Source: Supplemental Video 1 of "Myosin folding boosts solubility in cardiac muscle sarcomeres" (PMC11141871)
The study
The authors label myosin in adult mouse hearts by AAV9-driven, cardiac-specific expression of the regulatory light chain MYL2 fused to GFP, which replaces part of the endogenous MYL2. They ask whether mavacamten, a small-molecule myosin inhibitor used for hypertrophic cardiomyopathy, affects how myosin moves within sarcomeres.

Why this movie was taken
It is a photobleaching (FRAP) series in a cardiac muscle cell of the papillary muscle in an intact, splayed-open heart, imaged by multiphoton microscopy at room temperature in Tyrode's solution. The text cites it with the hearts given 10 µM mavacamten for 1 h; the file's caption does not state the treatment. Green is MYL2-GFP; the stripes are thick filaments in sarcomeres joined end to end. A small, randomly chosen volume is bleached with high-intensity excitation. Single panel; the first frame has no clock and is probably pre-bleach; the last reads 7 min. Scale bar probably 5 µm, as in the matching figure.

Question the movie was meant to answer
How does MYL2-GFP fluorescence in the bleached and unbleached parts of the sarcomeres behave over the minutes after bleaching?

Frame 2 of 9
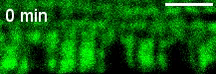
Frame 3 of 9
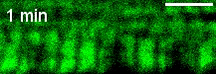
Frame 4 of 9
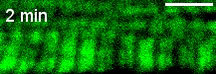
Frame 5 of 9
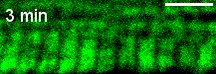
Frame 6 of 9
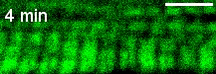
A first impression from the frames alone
A-bands bleached to very different depths regain similar shares of their loss. Seen: the A-band that kept only about a sixth of its label regained about 78% of its loss by 7 min, within the 72-86% range of A-bands that kept up to half. The first minute's return was also similar across the bleached half, with no front from the labelled end. Established: in FRAP, recovery independent of bleach depth and position is expected when slow unbinding limits the rate and mixing between sites is faster. Inference: MYL2-GFP, alone or on myosin, probably exchanges with a supply shared between filaments over minutes. The molecule that moves is not identified, and recovery of GFP from a reversible dark state would also be uniform.

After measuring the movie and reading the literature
Bleached heart sarcomere bands refill by similar shares
In one heart muscle cell, all six partly bleached bands of myosin filaments, which had lost 38% to 82% of their fluorescent label, regained similar shares of the loss (70-87% in 7 minutes), more than spreading within each imaged sarcomere could supply, although inside each band the most deeply bleached part ended up regaining the most.

What cannot be tested comes first: there is one movie of one cell, bleach width is nearly constant, and there is no fixed-heart, z-resolved or untreated series. One test also went against the simplest reading.

Three patches were bleached along the edge of a heart muscle cell, each centred near a sarcomere boundary, so that six A-bands lost different amounts of MYL2-GFP. The first reader saw that they regain similar fractions. In 6 of 6 bands this holds: bands that kept 18-62% of their label regained 70-87% of the loss by 7 min and 21-24% in the first minute. Equal half-times, 1.9-2.1 min, hold only if the display is near linear.

Inside the bands the picture is less simple. In the first minute all thirds regain about the same share (0.23, 0.20, 0.26), and no front enters from the labelled end. By 7 min the far, most deeply bleached third has regained 0.93 and the labelled third 0.52. A slope test separates simulated diffusion from simulated uniform return and rejects pure uniformity. Some redistribution within the band, or brightening of the gaps between bands, could cause this.

The more robust result is the amount. If label only spread within each imaged sarcomere, whole bands would regain 0.13-0.29 of the loss; the measured range is 0.70-0.90 in the same regions. The labelled thirds gained rather than faded in 6 of 6. A uniform supply fits the early frames better than the best in-plane diffusion (11.3 against 21.7 grey units). So most of the label seems to come from outside the bleached in-plane stretch.

The source paper infers within-sarcomere exchange from another field, where the unbleached half fades (Fig 1C) and a fully bleached sarcomere barely recovers (Fig 1D). It never plots recovery against depth. It does propose exchange with a soluble pool and neighbouring filaments, so the idea is not new; the nearest paper is the source itself.

The mechanism is untested. The bleach was 1-2 um deep, so filaments just above or below could supply label without any wide pool. Unbinding as the slow step is inference, and unchanged extraction rates with mavacamten do not favour release alone. A GFP dark state is a known artefact, disfavoured by drug dependence and Fig 1D. Focus drift may affect late frames, less the first two minutes.

Verdict: the observation stands for six bands in one cell; the interpretation is partly supported. Varying bleach width and depth, z-stack FRAP and fixed hearts would decide.

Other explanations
1. Redistribution only inside each in-plane sarcomere. Against: predicts 0.13-0.29 final share, observed 0.70-0.90 in that model's regions; labelled thirds do not fade. For: positive within-band slope as in diffusion, and the paper's Fig 1C shows it in another cell. As the sole route about 3%; as a minor part likely.
2. In-plane diffusion, with unbleached rows above as reservoir. For: final shares 0.78-0.87 match, and slopes resemble diffusion. Against: first-minute band shares would be 0.21-0.43, observed 0.20-0.25, and predicted slope at 1 min is too steep (+0.27). About 10%.
3. Short-range supply from unbleached depth: bleach was ~1-2 um deep. A version of the best explanation; one focal plane cannot separate it from a wide pool.
4. Reversible GFP dark state. For: a documented FRAP artefact (PMC4169462) and uniform by nature; no fixed control found in the text read. Against: recovery is drug-dependent, and a fully bleached sarcomere reaches only about 0.2 by 5 min in Fig 1D. A dark state alone does not predict the late within-band gradient. About 10%.
5. Focus drift or tissue change. For: top-region correlation with frame 1 falls to 0.59, top region dims 12% after the bleach, valleys brighten. Against: 42-48% of the loss returns in 2 min while lower unbleached blocks correlate at 0.93-0.97 with the 0-min frame; authors took z-stacks as a check. About 12% as main cause; late values are the least safe.

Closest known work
Nearest: PMC11141871 (the source, opened). Same experiment, same measure and the idea of exchange with a soluble pool. Left as new: six bands of one cell compared by depth, and whole-band recovery too large for within-sarcomere spreading.
PMC8972040 (opened, passages): KikGR-Myh3 in cultured myotubes; about 20% replaced in 10 min, half-times of hours, faster at filament tips. Same question of exchange along the filament; much slower, different tag and cells.
PMC9528119 (opened, passages): mouse heart stochastic replacement; RLC-GFP lost first from filament tips in 250 mM KCl. Extraction, not FRAP, in the passages read.
PMC4169462 (opened, passages): reversible GFP photoswitching in FRAP; the artefact rival.
PMC8205911 (opened, passages): FRAP binding-diffusion theory; rates often not identifiable. No muscle.
The source's reference 45, the earlier MYL2-GFP FRAP study, was not found in the searches and not read; it may hold a related analysis.

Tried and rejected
Whole-frame registration did not change the conclusion. The first 2D simulation had a Laplacian error and was discarded; a check is the corrected run. The 1D window fits have artificial edges and are secondary. A claim that recovery is uniform within the bleached half at all times was dropped: the front test, checked on simulated diffusion and simulated uniform return, found a gradient, confirmed by thirds. Its row-bootstrap intervals ignore drift and neighbour correlation and are too narrow. Equal half-times as evidence was weakened because they depend on a linear display. Loss from labelled flanks was sought and not seen, but unbleached bands were used as the reference, so a small general loss would be hidden. Valley brightening in unbleached regions is present but not interpreted.

